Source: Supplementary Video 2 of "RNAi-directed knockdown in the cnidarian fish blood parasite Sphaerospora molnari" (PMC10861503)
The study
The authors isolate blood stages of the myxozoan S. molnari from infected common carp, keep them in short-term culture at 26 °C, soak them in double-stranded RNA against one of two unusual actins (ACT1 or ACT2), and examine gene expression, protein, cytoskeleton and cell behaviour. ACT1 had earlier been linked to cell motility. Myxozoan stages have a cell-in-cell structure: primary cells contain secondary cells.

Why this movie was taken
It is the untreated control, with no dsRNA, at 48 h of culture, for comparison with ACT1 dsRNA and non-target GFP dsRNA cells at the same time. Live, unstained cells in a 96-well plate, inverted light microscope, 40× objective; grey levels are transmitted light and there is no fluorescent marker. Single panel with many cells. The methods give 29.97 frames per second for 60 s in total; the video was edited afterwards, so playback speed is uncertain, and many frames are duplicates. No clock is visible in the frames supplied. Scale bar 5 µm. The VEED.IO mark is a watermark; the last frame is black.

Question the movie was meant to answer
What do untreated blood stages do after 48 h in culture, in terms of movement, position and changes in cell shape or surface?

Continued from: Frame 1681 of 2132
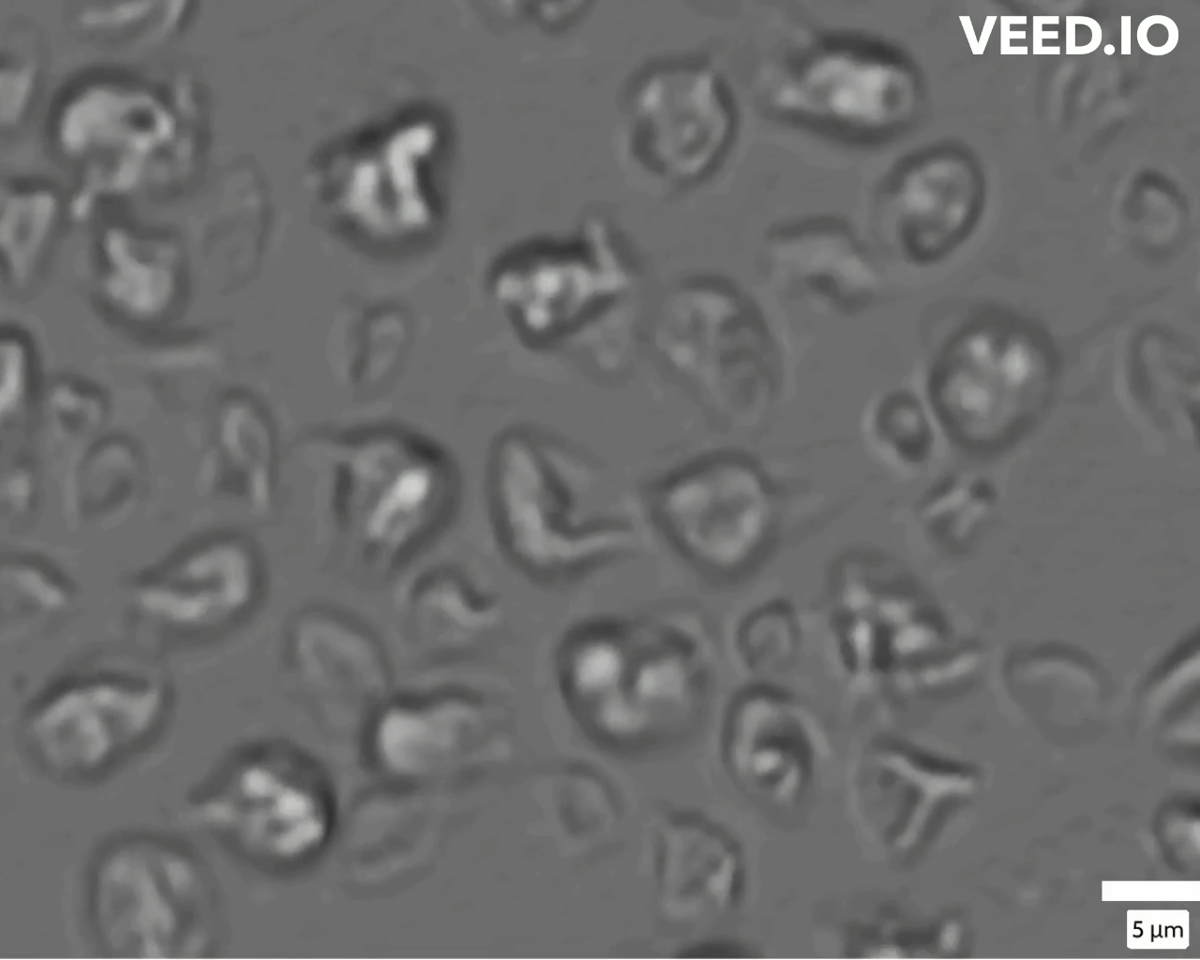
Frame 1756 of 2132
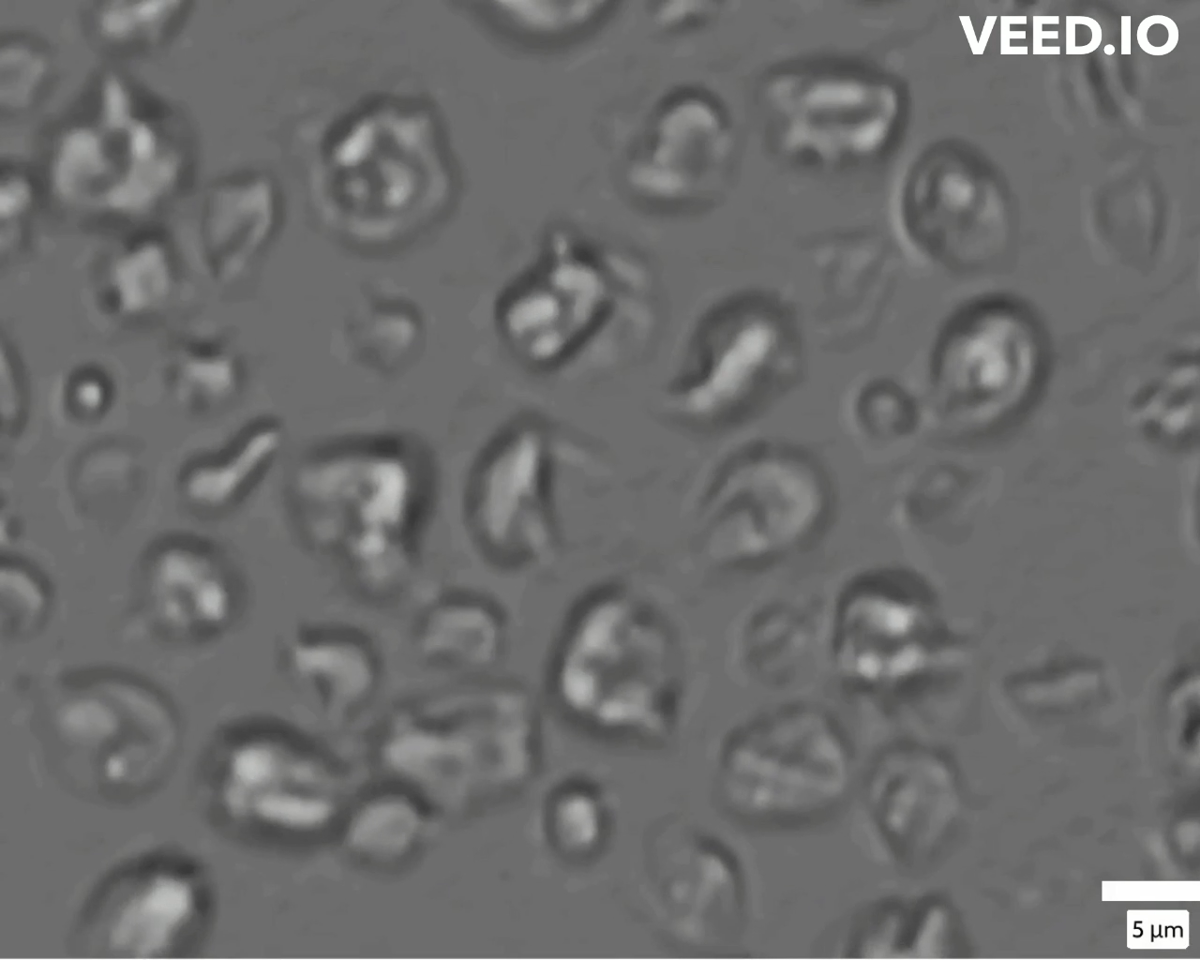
The parasites keep returning to earlier forms, and one primary cell does so almost cyclically. The large cell above the central pair alternates twice between a smooth, dense oval and an angular body with a side flap, and the same cluster of three bright lumps reappears each time. This suggests a cell rocking back and forth, or folding repeatedly, around cargo that keeps its arrangement.

The dense, branched upper-left cell first thrusts out a slim projection, then withdraws it and relaxes into a round body with rounded contents and a pale rim. Its contraction was therefore reversible, not early deterioration.

In the left cell of the pair, the L's foot shortens and a fine thread later appears at the opposite end, so its protrusion site is not fixed. The cell below stretches, rounds, becomes diamond-shaped and ends with many lumps. Its distinct bright bodies are lost from view, but a tumbling cell would hide and reveal its contents in this way, so their identity stays open. Travel remains slight.

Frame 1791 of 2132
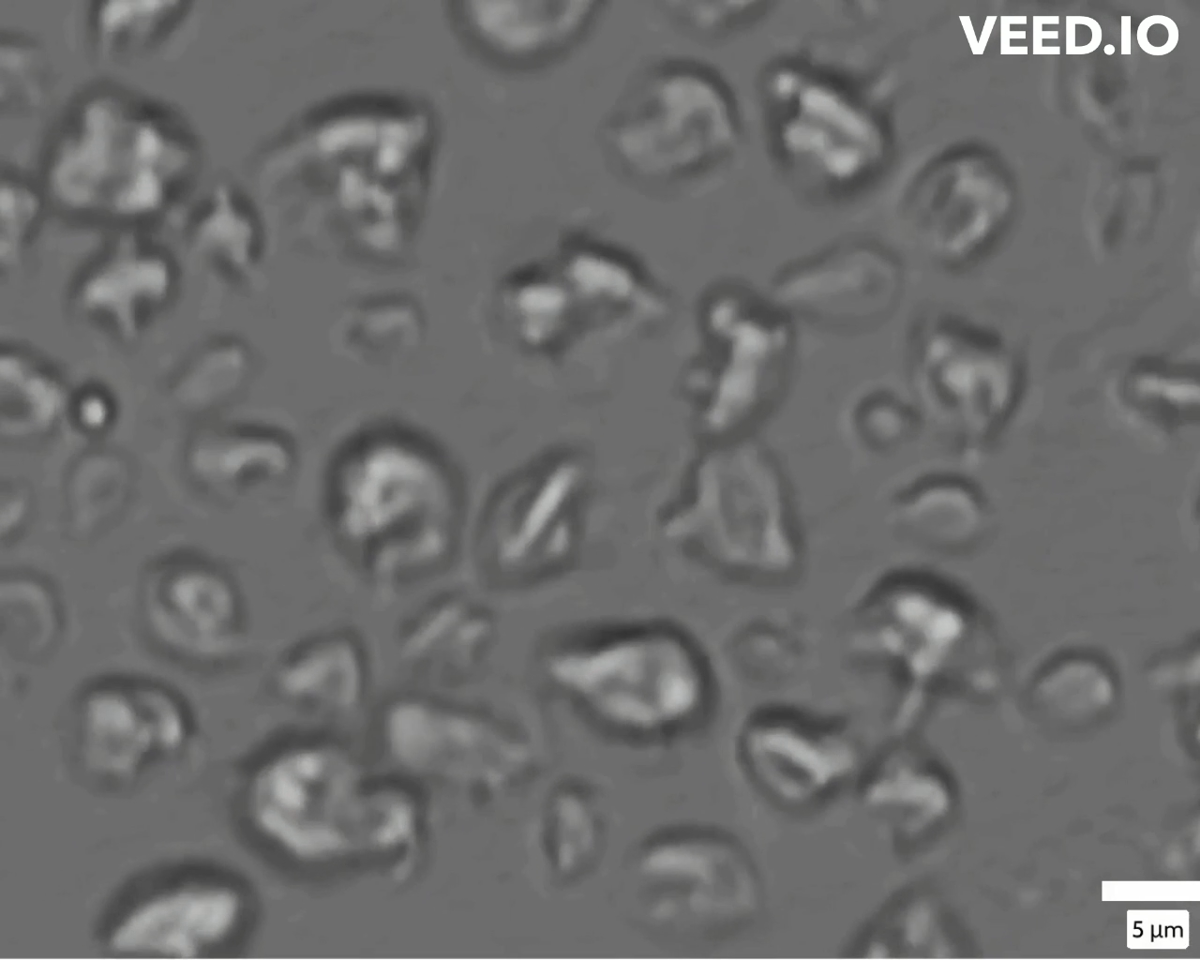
The parasites keep repositioning their protrusions, and in one primary cell the whole body turns as well. The cell below the central pair tapers from an oval to a point facing the pair, then its point and long axis swing together through about a quarter turn in some 30 frames. This favours rotation of the cell over a new protrusion, so turning may also explain some of the changes in its contents.

The large cell right of it replaces a side projection with diverging spikes, then a single stalk that reaches a small neighbour, probably by local actin assembly and retraction. The granular upper-left cell again spreads a pale sheet with its lumps at the opposite side, so this division of the cell body recurs.

At lower left, a small cell becomes angular and presses against a large primary cell until their outlines run together. Overlap or adhesion would explain this; neither fusion nor engulfment is shown. The left cell of the pair keeps its bar but loses its thread. The dark sphere now has a bright centre and no distinct knob, as if the pair had turned or left the focal plane; it need not have changed. Travel remains slight.

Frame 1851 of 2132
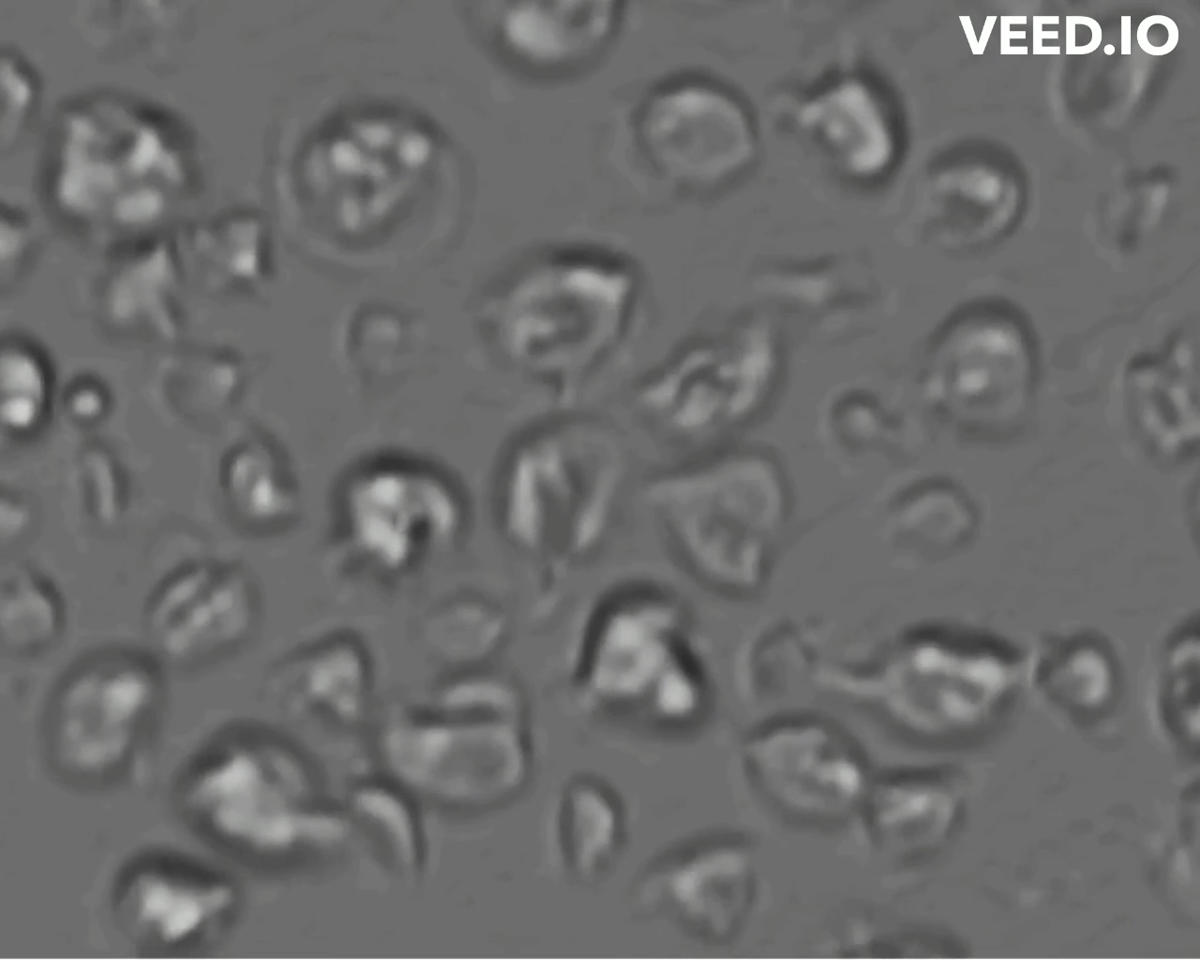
The parasites keep replacing protrusions quickly, and some now extend from opposite sides at once. The large cell right of the one below the central pair keeps its stalk on its small neighbour at first, then loses it, ending as a spindle with a long thread toward a pale cell and a short tip at the round cell opposite. Two separate extensions are hard to explain by rotation alone and probably reflect local actin assembly. The large cell above the pair also throws an arm toward its neighbour, then rapidly shortens it.

The granular upper-left cell's one-sided sheet gives way to a faint rim all around the lumps, so its thin margin can probably spread in every direction.

In the cell below the pair, several rounded lumps reappear, as expected if turning brings them back into view; they could be inner cells or granules. The left cell's bar shortens to an arch, turns by about 50° and back, and opens into two ridges, so the cell is folding as well as turning. At lower left, the pressed cells are distinct again, supporting contact over fusion. Travel remains slight.

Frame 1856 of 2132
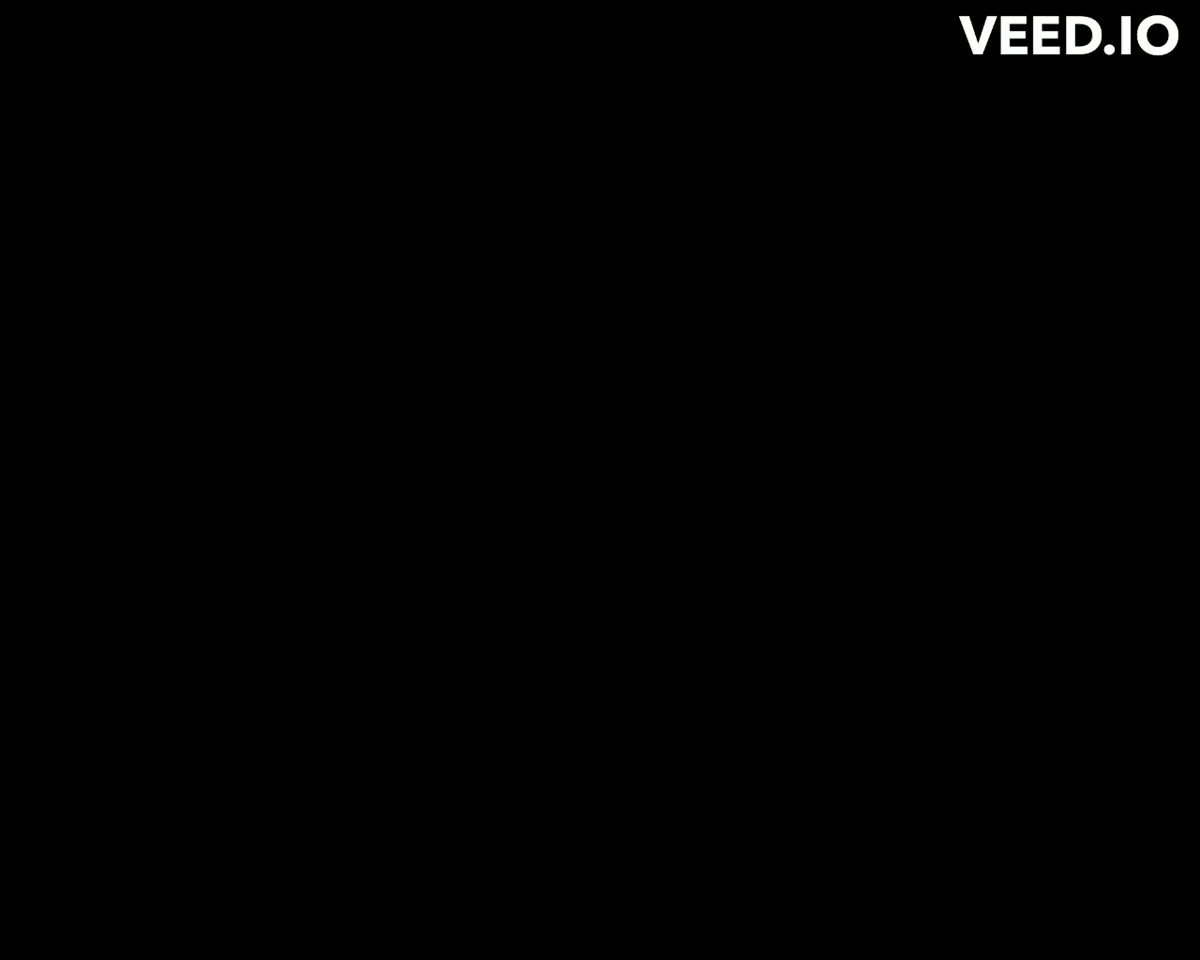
The parasites are still remodelling when the record ends; the black frame is the end of the footage, so it says nothing about the cells' fate. In the last visible change, the cell below the central pair draws its dark-capped body into a sharp wedge with a point on its lower flank, while its rounded lumps stay clustered inside. Local cortical tension around carried cargo would explain this, though turning could contribute. The left cell of the pair keeps its two ridges, now joined more clearly at the top, which supports a bent membrane fold. The large spindle cell keeps its long thread.

Overall, untreated cells at 48 h fold their surfaces reversibly, turn on the spot, first one way and then the other, and touch neighbours briefly, but barely travel. This is membrane-fold-induced tumbling (PMC5159882), and the turning matters as much as the folding when ACT1 knockdown is judged, because a cell could keep making folds and yet stop rotating. This movie shows the behaviour only: actin as its driver remains an inference here, and the lumps' identity as secondary cells is unproven.

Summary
*Sphaerospora molnari* blood stages at 48 h keep folding their surfaces and turning on the spot while carrying rounded contents inside. Frame numbers serve as time; the visible record is about a minute if playback is real time. At frame 1 the population already mixes round, angular and tapered cells. By 236–471, cells round up, stretch and recover in place, and one cell's dark granule travels to the lower edge, up to the top and down again within about 110 frames. From 706 they add flaps and trailing threads. From 941 many alternate between compact, thick-looking forms and thin, spread ones, with neighbours out of step (1151–1286); some of this is flat cells turning edge-on. Before 1426 one bar-shaped cell turns about 140° in some 55 frames, and it rocks to and fro afterwards. Folds, horns and tails come and go through 1426–1556. From 1681, thin sheets spread away from clustered lumps. Cells are still changing just before the black frame at 1856. Contacts with neighbours are mostly brief. This matches the membrane-fold-induced tumbling described before, which actin and myosin inhibitors stop (PMC5159882), but actin is not visible here. The lumps could be secondary cells or granules. I saw no division or clear lysis.

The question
Untreated cells remain highly active: they fold and protrude their surfaces, tumble in place, and touch and release neighbours, but barely travel. The movie answers clearly for shape and surface (236–471, 941, 1426–1446, 1681, 1851) and, in individual cells, for turning (236, 1426, 1556, 1791). Position is answered partly. Between the start and the end, several cells, including the nearly inactive dark sphere, shift the same way by roughly 4–7 µm, while a lower neighbour hardly moves. Faint background marks stay fixed, so the stage did not move; much of the shift is probably passive drift or settling rather than crawling. Bright features strengthen slowly through the record and the sphere's centre brightens, so a gradual focus change may exaggerate the bright ridges seen later. Uncertain playback prevents firm rates. The movie cannot show what ACT1 knockdown changes. Measured alike, cell images here changed faster than in both matched 48 h dsRNA movies, but the GFP control was as slow as ACT1 knockdown, so overall change of appearance does not isolate the knockdown; rotation must be scored cell by cell.

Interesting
1. Thin margins exclude the lumps. Sheets spread while bright contents stay clustered (1681, 1791), once with a rim all around (1851). This could mean an organelle-poor, lamella-like cortex; actin 1 is known to be concentrated in the outer cell (PMC5159882). Moderately sure; live actin, membrane and nuclear labels would test it.

2. The direction of turning reverses often: one cell turned far in one direction, then rocked through about 50–60° several times (1426, 1556, 1681, 1851). If each fold pushes the cell from a new place, fold position should predict the next turn. Fairly sure of the reversals, unsure of the cause, because the pushing folds are rarely clear. Fast three-dimensional imaging with a membrane label would test it.

3. Some protrusions outlast the usual brief fold without moving the cell: a tail stayed on one side for about 50 frames while the body hardly advanced (1511). These cells are known to use no surface traction, and this activity may suit suspended life in blood. Moderately sure of the observation, low for function. Tracking with drift correction, in confinement and under flow, would test it.

